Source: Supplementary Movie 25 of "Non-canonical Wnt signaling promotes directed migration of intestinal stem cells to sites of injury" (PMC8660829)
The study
The authors dissect intestines from adult female flies, keep them alive in culture medium and film intestinal stem cells (ISCs) in the posterior midgut, with or without damage by bacterial infection or laser, and after changing the activity of chosen genes.

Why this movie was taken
It belongs to the tests of whether altering the cell cycle affects ISC behaviour. Wee1, a negative regulator of the cell-cycle kinase Cdk1, is knocked down by RNAi in ISCs of an undamaged gut, to speed progress through G2. ISCs carry a cytoplasmic fluorescent protein (GFP/YFP), shown in grey. Coloured dots and lines are manual tracks of individual ISCs, placed at the leading edge or, in cells without a protrusion, at the most distal part of the cell cortex. Single panel, spinning disk confocal, one frame every 10 min; the clock (hours:minutes:seconds) runs from 00:00:00 to 02:30:00. No scale bar; comparable movies in the paper are 81 µm wide, but the size is not confirmed for this one.

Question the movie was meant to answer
What do the shape and position of ISCs do over time when Wee1 is depleted without tissue damage?

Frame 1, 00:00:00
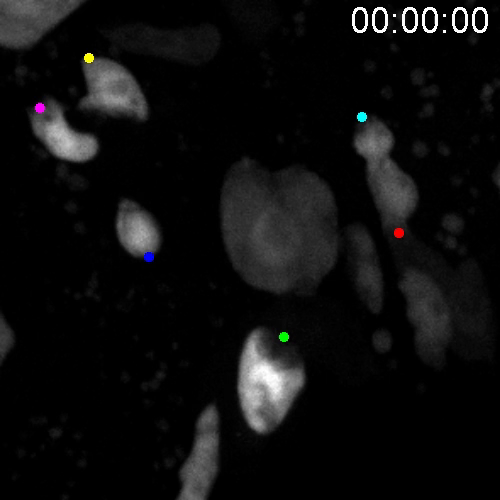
The adult fly's posterior midgut is a single-layered epithelium of large absorptive enterocytes, unlabelled here and so occupying much of the dark space. Small intestinal stem cells (ISCs) sit at its base, close to the basement membrane and visceral muscle. They divide to renew themselves and to make enteroblasts, which become enterocytes, or enteroendocrine cells. In undamaged gut ISCs are generally rather static, and damage raises their division. Wee1 normally holds Cdk1 inactive by inhibitory phosphorylation, so depleting it should ease entry into mitosis. The experiment asks whether that cell-cycle push alone, without injury, changes ISC shape or makes the cells move.

At the start the cytoplasmic reporter reveals scattered ISCs of varied form: one compact oval, one crescent, one with drawn-out corners, and a strongly labelled cell whose upper side holds a dim recess, perhaps a thin lamella or a contact with an unlabelled neighbour. Two tracked bodies meet at a narrow neck, their marked ends facing apart; they may be sister cells, though one frame cannot prove a recent division. The large, weakly labelled cell in the centre is probably differentiating progeny that retains reporter. No long, thin protrusion is obvious, and movement cannot yet be judged.

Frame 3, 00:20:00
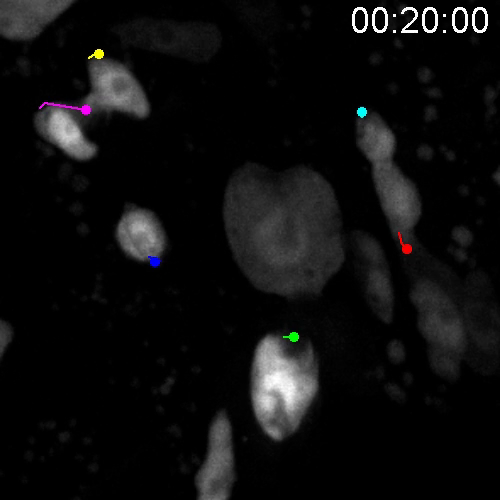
The ISCs are reshaping their edges while their bodies stay largely in place, and none divides in these 20 minutes. The crescent-shaped cell changes most: a faint cytoplasmic extension appears to span the gap toward its neighbour, so its tracked edge switches to that side in the last 10 minutes. This is probably a thin, actin-driven protrusion, although the neighbour's drawn-out corner could contribute to the bridge. The jump in the track therefore marks a new leading edge, not migration of the cell.

The oval cell loses its pointed end and rounds up, which could be simple retraction or early mitotic rounding; no mitotic figure is resolved. In the strongly labelled cell, one flank extends along the dim recess and narrows it, fitting a remodelling edge. Its sideways shift is mostly shared by nearby cells, so the tissue is probably moving. The joined pair lengthens as its upper body becomes less round, but tissue stretch may account for part of this.

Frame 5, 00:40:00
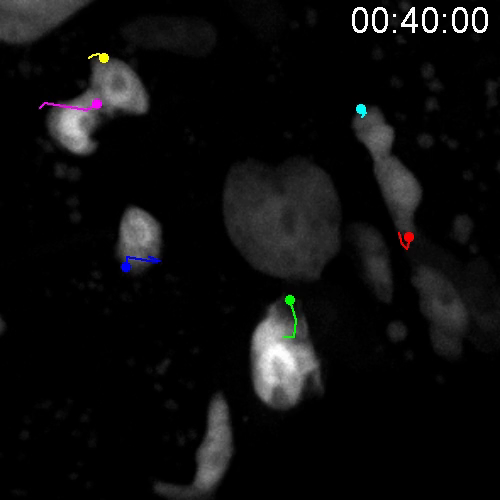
Several ISCs now push out thin protrusions in a gut that has not been injured, and at least two begin to shift their bodies; none divides. The strongly labelled cell advances a dim, tapering cap toward the large central cell, filling the former recess, while its rear follows. The whole neighbourhood drifts the same way, but the cell outpaces it, since the gap ahead roughly halves. This supports a thin lamella, probably actin-driven. A small bulge on its flank also becomes a pointed, backward-directed process, so protrusion is not confined to one front.

The crescent-shaped cell thickens its bridge, and its body moves toward a nearly stationary neighbour. My earlier reading of the track jump as only a new leading edge is incomplete: translocation, or contraction along the bridge, has followed.

The oval cell elongates again with a dim basal-looking skirt, weakening the case for mitotic rounding. The joined pair stays connected, its far end moving mostly with the tissue. Without a control here, Wee1 loss cannot be assigned as the cause.

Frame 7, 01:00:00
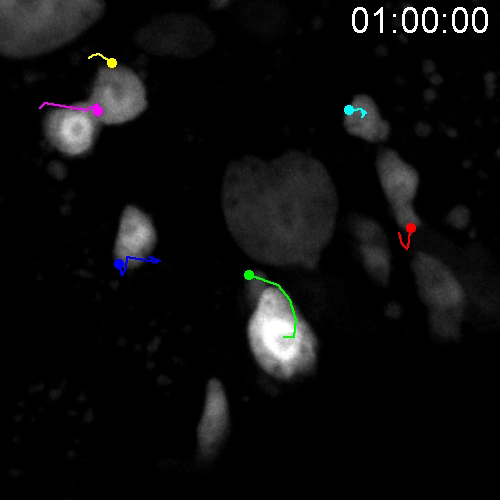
The ISCs keep remodelling and two change partners, but none divides. The strongly labelled cell keeps advancing: its rear moves two to three times as far as the large cell and surrounding tissue drift. It also steers. Its broad cap briefly splits into flanking edges, then the front narrows and a dim lobe extends to the other side, stopping just short of the large cell's margin. Loss of competing protrusions probably lets one front dominate. The backward flank process is mostly withdrawn.

The crescent-shaped cell and its neighbour, bridged until 50 minutes, are both round and abutting by 60. The crescent cell's dark nucleus is still outlined by reporter, arguing against mitotic rounding. The upper-edge tissue drifts toward them, so compression may help close the gap.

In the joined pair, the neck thins and then shows a gap as the upper body compacts, suggesting detachment, though a thread out of focus could remain. The oval cell's base spreads, then partly withdraws.

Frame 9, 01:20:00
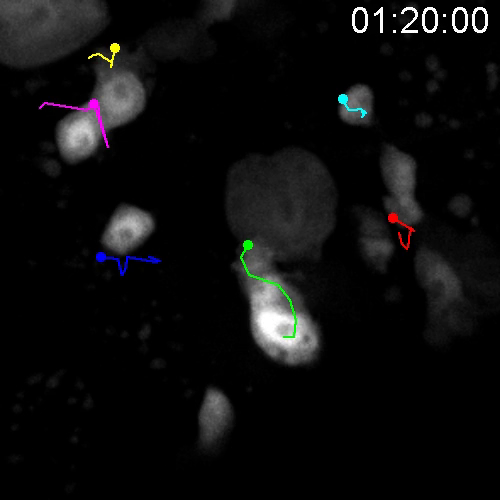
The strongly labelled ISC is now exploring with a forked front and then choosing one branch. By 70 minutes it has two dim lobes, one reaching under or over the large cell's margin and one pointing away. By 80 minutes the outward lobe has mostly withdrawn and the other has broadened. The front gains far more ground than the tissue drifts, but the rounded rear and the nucleus gain only a little on the drifting large cell. Protrusion, probably actin-driven, therefore runs ahead, and the body has mostly yet to follow; competing fronts are being tried before it commits.

The abutting cells stay in contact. The upper one spreads a dim fan away from its partner by 80 minutes, whereas the former crescent cell's tracked edge flips out and back without matching body travel.

The former joined pair is clearly parted: the upper cell's beaded lobe disappears, supporting detachment, and the lower cell broadens its far end into a side lobe. The oval cell pulls in its base. Dark nuclei remain visible in several cells and none divides, so this motility is occurring without visible mitosis.

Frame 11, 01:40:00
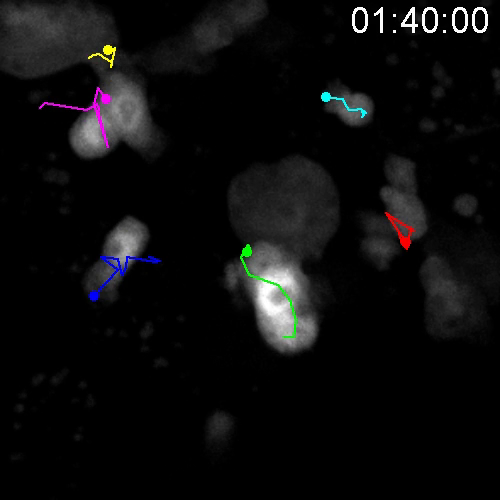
Two ISCs now move their contents toward their fronts. In the strongly labelled cell, the lamella widens along the large cell's margin, putting out short lobes on both sides by 90 minutes, but its tip barely advances. The nucleus, a dark hole in the reporter, instead moves steadily toward the front, more than twice as far as the rear does, although the tissue drift has begun to reverse. This is probably nuclear translocation by actomyosin, perhaps with the large cell blocking the lamella.

The lower cell of the parted pair empties forward, away from its former partner. A constriction forms behind its broadened far end, and the share of its reporter behind the neck falls from over half to about a seventh while the total stays roughly constant. Cytoplasm is thus probably being squeezed through the neck into the leading part; no mitosis preceded it, so cytokinesis is unlikely.

The oval cell, quiet at 80 minutes, grows a pointed base and then, within 10 minutes, a dim protrusion about as long as its body. The upper abutting cell adds a second extension opposite its fan, and the detached small cell buds a lobe away from its former partner. A spindle-shaped cell fades, probably leaving focus.

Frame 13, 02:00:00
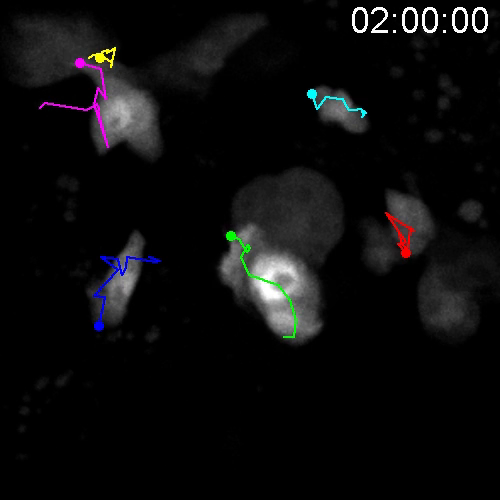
Protrusions are now being followed by cell contents, and the ISCs still do not divide. The former oval cell becomes a spindle: its rear tapers while cytoplasm moves into the dim protrusion, which brightens and lengthens beyond the tissue drift. Rear contraction may drive this flow. The small detached cell likewise fills the lobe it budded, and its former partner completes the same manoeuvre: the part behind its neck collapses to a thin thread holding a few percent of the reporter, leaving one compact body ahead.

The strongly labelled ISC turns outward. Its nucleus keeps gaining on the reversed tissue drift but slows as the body presses against the large cell, and its broad cap gives way to a ragged, thickening lobe along and away from that cell's margin. This fits obstruction, with the front seeking a free path.

The former crescent cell does more than extend: its bright body slides by about half a cell diameter onto the dim upper cell, whose nucleus shifts much less, and their outlines merge. Overlap is likelier than fusion, though the boundary is unresolved.

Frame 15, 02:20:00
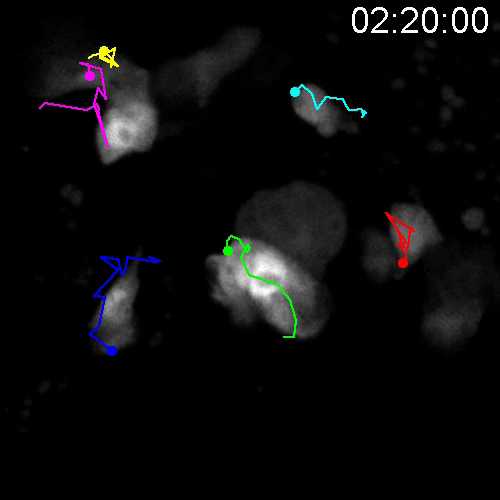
Several ISCs are now moving their bodies into the protrusions they built, still without dividing. The former oval cell shows this best: its cytoplasm shifts into the leading end, which broadens, while its rear thins to a faint tail. The body travels at least three times as far as the surrounding tissue drifts, so this is migration, probably with rear contraction. The small detached cell advances across the drift direction, trailing a dim remnant.

The strongly labelled ISC abandons its tip along the large cell and spreads a frayed lamella away from it. Its nucleus shifts toward this new side, first quickly and then slowly, while its rear dims and resists the tissue drift, supporting a detour around an obstacle.

The former crescent cell withdraws one lower lobe and compacts. Its bright, nucleus-containing body is now distinct from dim material above, favouring overlap over fusion, and it is now largely past its partner. In the lower cell of the former pair, only a faint, shortening thread still points toward the old partner, while the compact, wedge-shaped body ahead of it holds essentially all the reporter; the thread behaves like a trailing retraction fibre, not a second cell.

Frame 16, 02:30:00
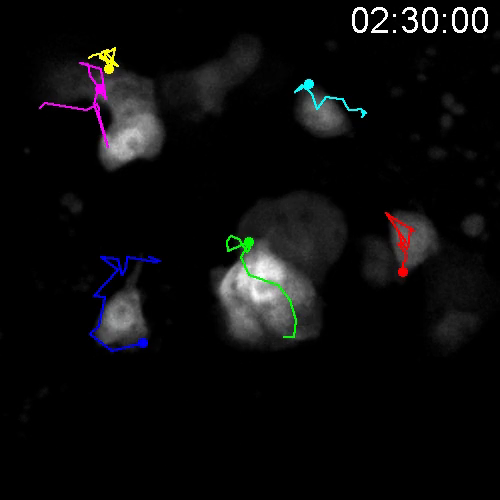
The ISCs end the movie by pulling in protrusions and gathering cytoplasm. The strongly labelled ISC replaces its frayed lamella with a thicker, smoother-edged lobe, while a dim tip reappears against the large cell. One rear corner draws in, but its footprint stays about the same and its nucleus barely advances, so the cell is redistributing its edge more than contracting, and my detour reading is weakened: it has not committed to one path.

The former oval cell becomes pear-shaped around a now clear nucleus, leaving a thin tail where its rear narrowed. Its leading edge moves to the opposite corner of a broad base, while its body goes little further than the drift. The small detached cell absorbs its trailing remnant, withdraws its tip and becomes a compact oval, probably pausing. Its former partner has lost nearly all of its trailing thread.

No ISC visibly divides in 2.5 hours. Midgut mitoses elsewhere last 30–60 minutes (PMC6277200), so ten-minute sampling should not miss one in a cell that stays in view. These Wee1-depleted cells remodel, and some migrate, without deliberate damage. Whether G2 is actually shortened, or whether this drives the motility, needs cell-cycle markers and controls.

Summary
ISCs normally sit at the base of the midgut epithelium and are fairly static without damage. Wee1 restrains Cdk1, so its depletion should ease entry into mitosis. Here, ISCs in an undamaged gut remodel throughout, and several migrate. By 00:40 the strongly labelled ISC extends a lamella toward the large central cell and its body follows. It forks and selects fronts around 01:10–01:20, its nucleus surges forward at 01:20–01:40, and it ends broad and spread against the large cell. The crescent-shaped ISC bridges to a neighbour by 00:40, abuts it by 01:00, and from 01:40 slides its body across it. The joined pair parts between 01:00 and 01:20. Its smaller member moves away, and its larger member moves the other way, passing its cytoplasm through a constriction by 01:50 and leaving a thread that is nearly gone by 02:30. The oval ISC builds a long protrusion by 01:40, becomes a spindle by 02:00, and by 02:30 has moved its body, leaving a thin tail. The probable cycle is actin-driven protrusion, cytoplasmic and nuclear advance, then rear contraction. No division is visible.

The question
The movie answers partly. Wee1-depleted ISCs change shape repeatedly without deliberate damage, and five shift their bodies beyond the tissue drift, which itself reverses near 01:30: the strongly labelled cell (00:20–02:20), both members of the parted pair (from about 01:20), the oval cell (01:40–02:20) and, probably, the former crescent cell (01:40–02:20). The upper cell of the abutting pair mostly remodels its edges, and some track jumps reflect switching fronts more than travel. Cell outlines change by about 20% per 10 minutes, against about 10% in the paper's movie of ISCs in undamaged, homeostatic gut and about 14% in its movie of infected gut. That supports unusual restlessness, but it is one gut each with different labels and magnification, not a matched control. Dissection may also stress the gut, and neither Wee1 loss nor a shortened G2 is shown. Mitoses lasting 30–60 minutes (PMC6277200) should have been seen in cells in view, but they are rare, so so few cells cannot show whether division rate changed. The motility cannot be linked to a cell-cycle phase.

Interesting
First, the strongly labelled ISC stalls and redirects its front where it meets the large cell (01:40–02:30). Large neighbours may act as obstacles or as adhesive guides. I am moderately sure of the redirection but unsure of its cause; labelling membranes in depth, then ablating the large cell or reducing adhesion in it, would test this.

Second, its nucleus moves out of time with its front and rear: while the tip is nearly still (01:20–01:40) the nucleus travels more than twice as far as the rear, then slows. Actomyosin or microtubule motors may move the nucleus separately; the paper's own description of its Klar knockdown movie in infected gut reports impaired body translocation but intact protrusion. Confidence is moderate, since rotation or focus changes could contribute; nuclear and myosin markers, with Klar loss in Wee1-depleted cells, would help.

Third, one pair separates (01:00–01:20), both members then moving apart, while another comes together and one cell crosses the other (00:40–02:20). Migration might disperse sister cells and create new contacts that influence fate signalling. In cultured midguts, sisters that both went on dividing moved apart over time (PMC9578704), but here kinship and contact are unproven. Lineage labels, a membrane marker and a Notch reporter would test it.

